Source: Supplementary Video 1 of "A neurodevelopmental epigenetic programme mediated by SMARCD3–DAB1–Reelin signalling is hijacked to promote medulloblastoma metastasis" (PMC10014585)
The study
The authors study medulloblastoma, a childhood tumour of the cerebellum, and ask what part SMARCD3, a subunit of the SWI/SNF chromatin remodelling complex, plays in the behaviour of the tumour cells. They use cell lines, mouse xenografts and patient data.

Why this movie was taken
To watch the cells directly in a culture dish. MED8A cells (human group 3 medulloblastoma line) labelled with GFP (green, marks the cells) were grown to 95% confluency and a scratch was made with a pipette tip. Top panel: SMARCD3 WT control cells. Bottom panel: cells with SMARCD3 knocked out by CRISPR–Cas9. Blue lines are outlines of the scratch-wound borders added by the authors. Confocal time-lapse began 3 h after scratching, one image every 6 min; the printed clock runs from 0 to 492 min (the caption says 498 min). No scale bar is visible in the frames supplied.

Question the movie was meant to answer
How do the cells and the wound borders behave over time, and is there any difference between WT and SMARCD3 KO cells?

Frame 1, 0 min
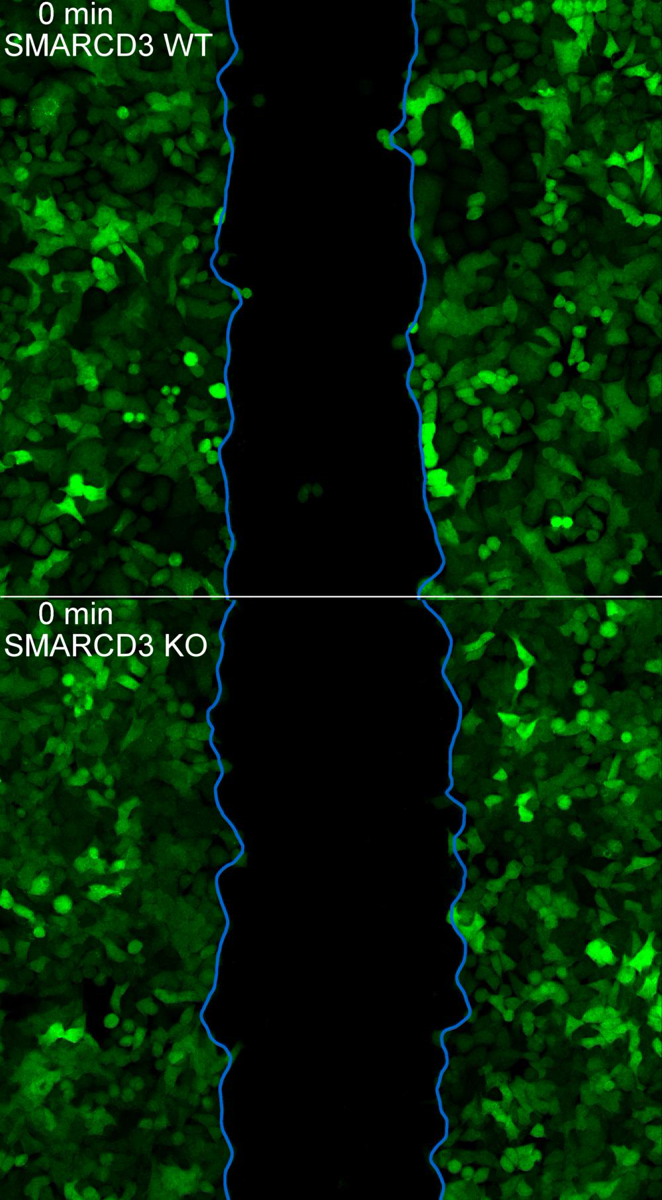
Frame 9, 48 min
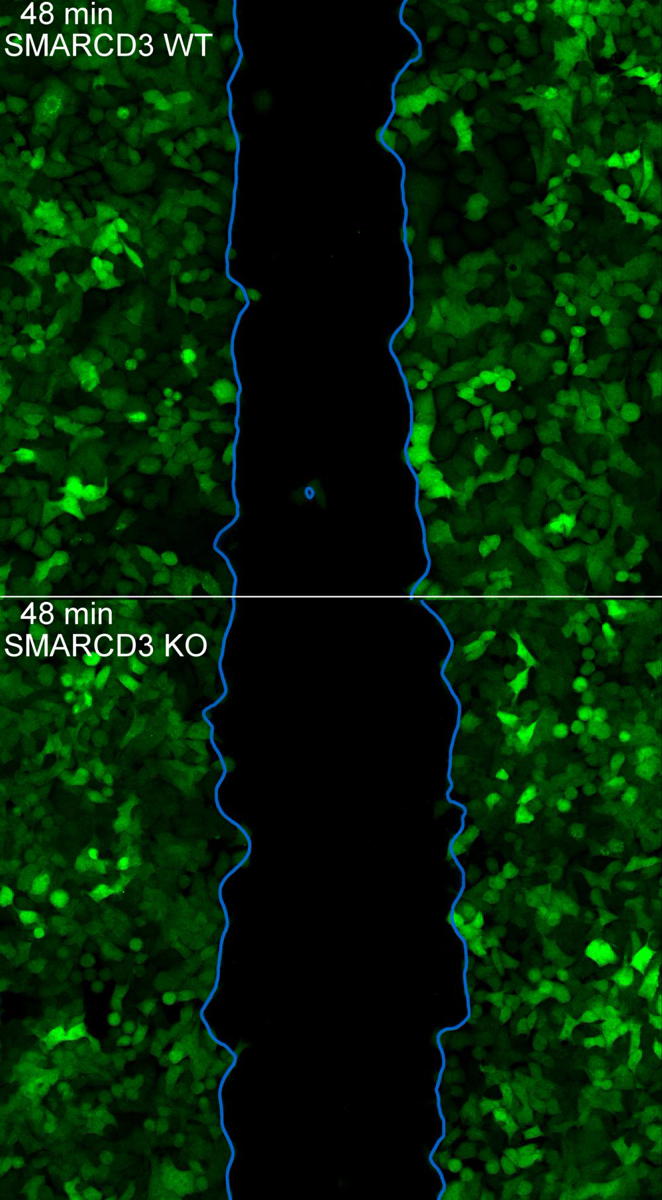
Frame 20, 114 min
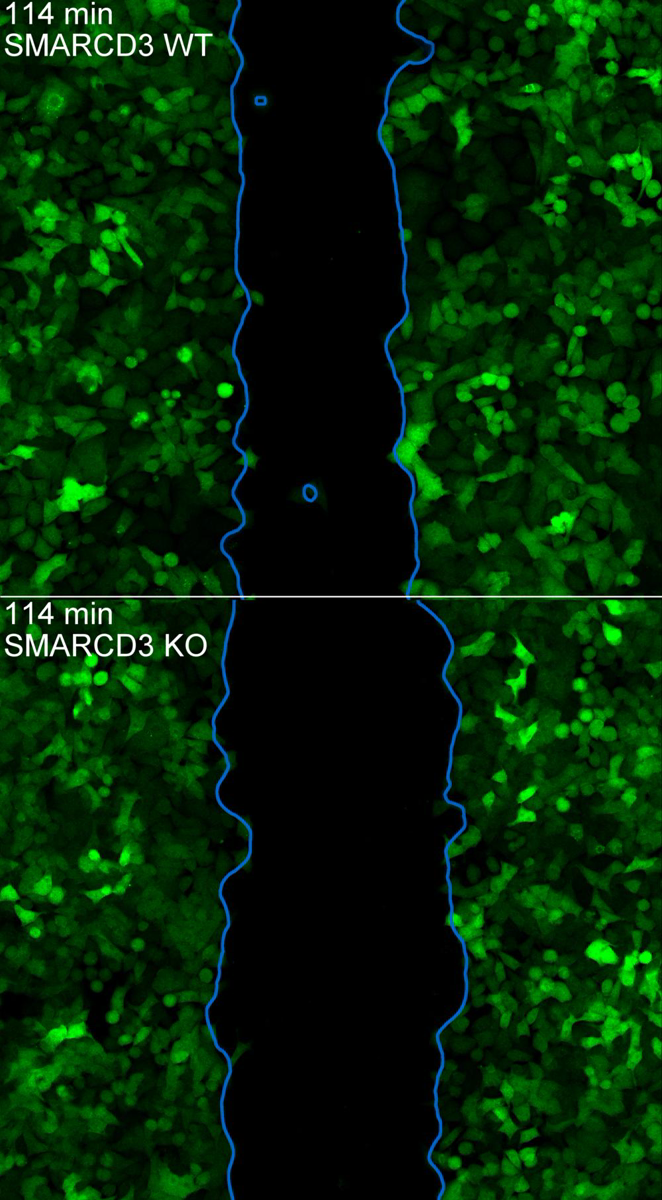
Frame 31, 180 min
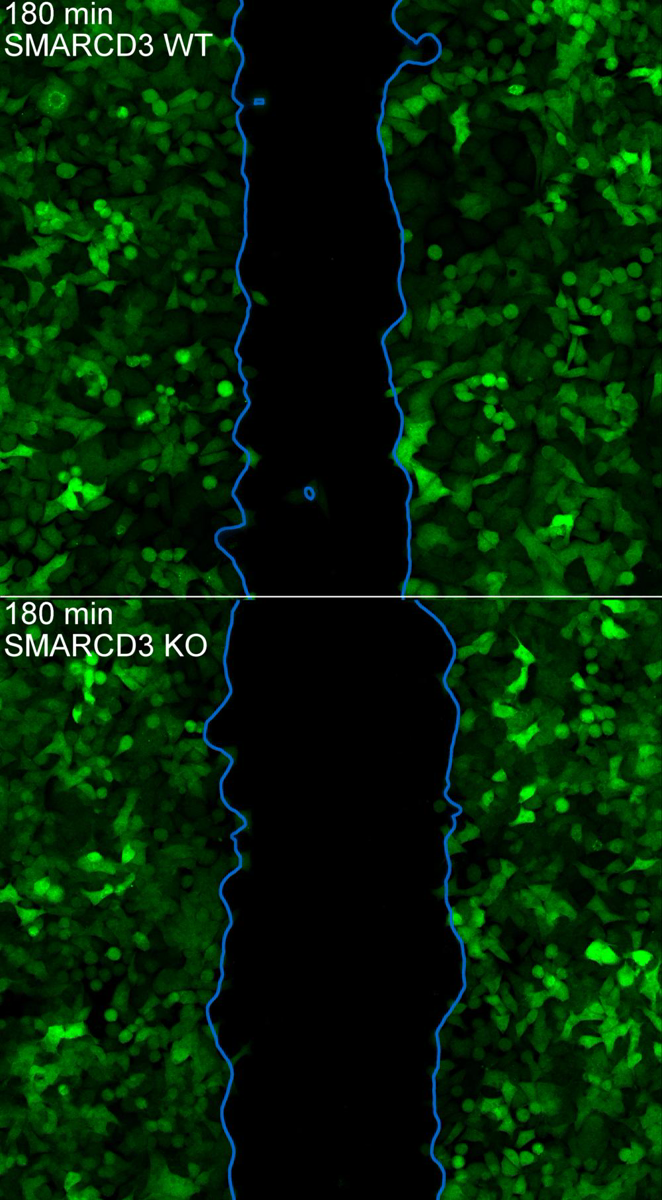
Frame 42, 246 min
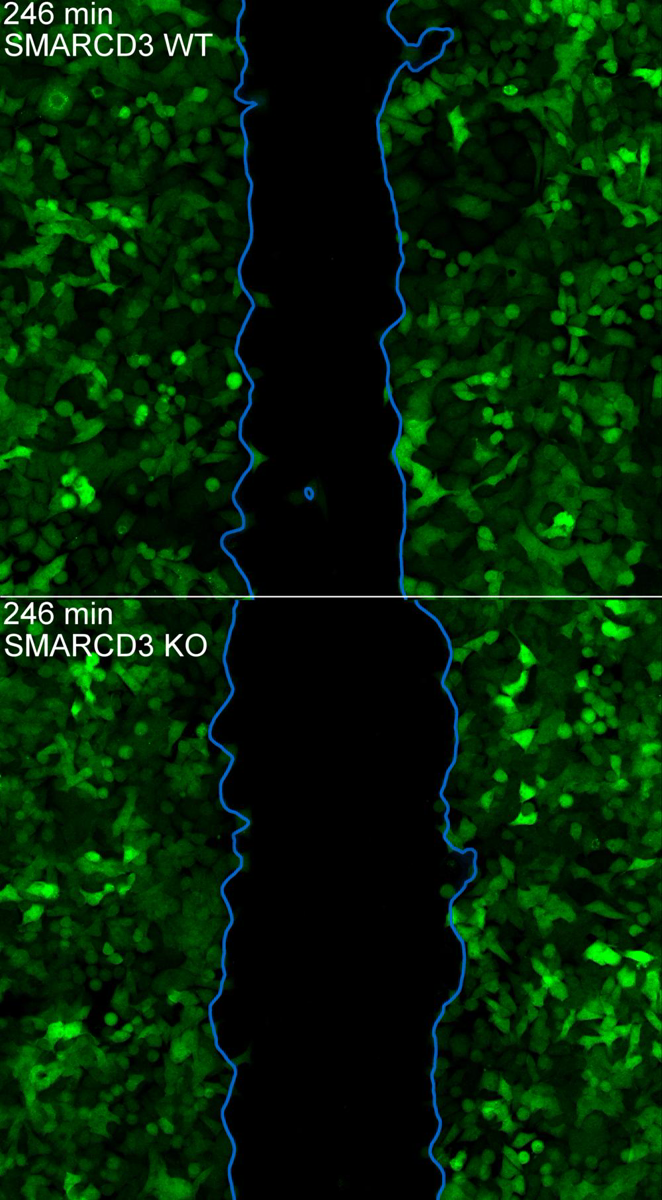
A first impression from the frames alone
Round cells a few cell widths apart drift in opposite directions behind the WT margin. Frames: once round (about 60 min), the bright cell behind the margin is carried toward the gap by more than one rounded-cell width, keeping pace with the border. The deeper round cell slides steadily away from the gap by nearly two rounded-cell widths over the movie. The doublet behind it creeps toward the gap, so it and the deeper round cell converge. The stranded pair in the gap and a cluster of small round bodies stay almost fixed, which argues against stage drift. The notes treat the interior as static and do not mention backward movement. Inference: the border is not pulled along by a coherent forward-moving sheet. Cells near the edge move outward while a zone behind it stretches or recirculates. Round cells may also be passengers on spread cells and so report movement of dim cells below.

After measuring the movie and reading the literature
Scratch edge advances while one cell slips back
Behind one edge of the scratch a bright round tumour cell slid backwards while another rode forwards with the edge; the sheet around them mostly moved forward less and less with depth, and at most a small patch near the backward cell moved back with it.

The limit first: one movie, one field per genotype, no z-stack and no nuclear label. Why the backward cell moves cannot be tested here, and a longer-lag test partly went against my first conclusion.

The movement itself is real. Behind the left WT margin the edge cell advanced 25.7 px with the border, the deeper cell slipped back 22.9 px and the doublet crept forward 9.3 px. The kymographs are continuous, and neither the stranded pair nor deep tissue shows matching sideways drift. The backward cell is 1 of 9 round cells tracked at 25-75 px depth behind this margin; 4 of 9 moved forward clearly. It covered about one and a half cell widths, less than claimed.

The reader proposed that cells near the edge go outward while a zone behind stretches or recirculates. Stretching is supported: at 2 of 2 WT margins forward drift falls from about 13-16 px beside the edge to about 0-2 px at 90-120 px depth, and shifts of a quarter pixel imposed on the images are recovered. A continuous backward zone is not supported: with the cell included, at most 2 of 15 row-bands behind the WT-left margin go back at 25-90 px (lag 10).

A small backward pocket is not excluded. Removing windows that touch the cell cancelled the local backward signal at short lag, but at longer lags -1.3 to -6.2 px remained at 45-65 px, from few windows, with the backward bands lying directly above and below the cell. The narrow ring around it moved back 4 to 12 px, less reliably at longer lag; wider rings stayed within about 3 px of zero while the cell moved 23. I therefore favour one cell moving through a nearly still surround (65%), with a small pocket as the main rival (30%).

Other results against a simple picture: deep tissue on the right drifts slightly away from the gap in both genotypes, and KO round cells at 25-65 px averaged -5.8 px, partly from a likely linking error. My earlier hint of a shallower KO response did not survive longer lags.

The paper's figure for this experiment, Extended Data Fig. 2j, plots speed, velocity and directionality, unsigned and without depth. The other two movies cannot test the finding. Velocity falling with depth, with occasional reversal far back, is known from MDCK sheets (PMC5990758), and stretching behind the edge from tumour sheets (PMC4109844). What is left is one example of an ordinary kind.

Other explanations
Small local pocket moving backward with B, a limited form of the reader's recirculation (about 30%): for, residual backward bands at y 323 and 389 and the 10-20 px ring; against, wider rings are still and few windows remain. B carried on one hidden cell is included here.
Continuous backward or recirculating zone along the WT margin (about 3%): needs most bands at 25-90 px to be backward; counted 1 of 15, 2 of 15, 2 of 15 in WT left with B included (lag 10, 25-45, 45-65, 65-90 px); in WT right 1, 0 and 4 of 15, the last balanced by 4 of 15 forward.
Deep backward drift: right side at 160-230 px is backward in both genotypes, WT -2.7+-1.0 and KO -3.1+-1.1 (5 of 15 bands each, lag 10). Cause unresolved (field distortion or retraction); it is far from B and not in the left panels.
Stage drift or tracking error for B (about 2%): continuous in kymograph and montage, though a second round cell appears beside it near frame 57.

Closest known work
Nearest: PMC5990758 (opened). MDCK monolayers; cites velocity decreasing with distance from the front, and reports zero and occasionally negative velocity far from it. Same: decay with depth and occasional reversal. Differs: epithelial strips, division inhibited, reversals far back rather than a few cells in.
PMC4109844 (opened): DA3 tumour and MDCK scratch assays; stretching, acceleration and coordination spread backward from the edge. Same: depth-dependent stretching in a tumour sheet. Differs: HGF/SF, waves, which I did not test.
PMC7996888 (opened): tracks glioblastoma wound edges only.
PMC7075903 (not opened, abstract): uncoordinated motility gives swirl-like correlations in confluent sheets.
Left as new: only one example, in MED8A, of a cell moving back about 40 px behind an advancing margin.

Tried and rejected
1. My first statement that the local backward signal vanishes without B: true at lag 5 (+0.4 and +1.2 px), not fully at lags 10 and 20; withdrawn.
2. My earlier suggestion that forward drift reaches less deep in KO: not upheld. KO left at 45-65 px is 2.9 (lag 10) and 4.9 px (lag 20) against WT left 7.0 and 4.4, so at lag 20 KO is not shallower.
3. Opposed neighbours as a general rule: both moving >8 px and within 60 px, opposed in 2 of 10 (WT left), 1 of 2, 2 of 3, 2 of 3 pairs; too few.
4. KO round cells at 25-65 px averaged -5.8 px (n 16, median -4.3), against a forward rule for round cells in KO; includes the -33 px track, probably a linking error; a second (KO right, -16) is a real shift of a shape-changing cell.
5. Tracker lost seed D; discarded. WT-right drift nearest the edge fell to 9.3 px at lag 20, below 25-45 px (9.4), so that profile is not strictly monotone.

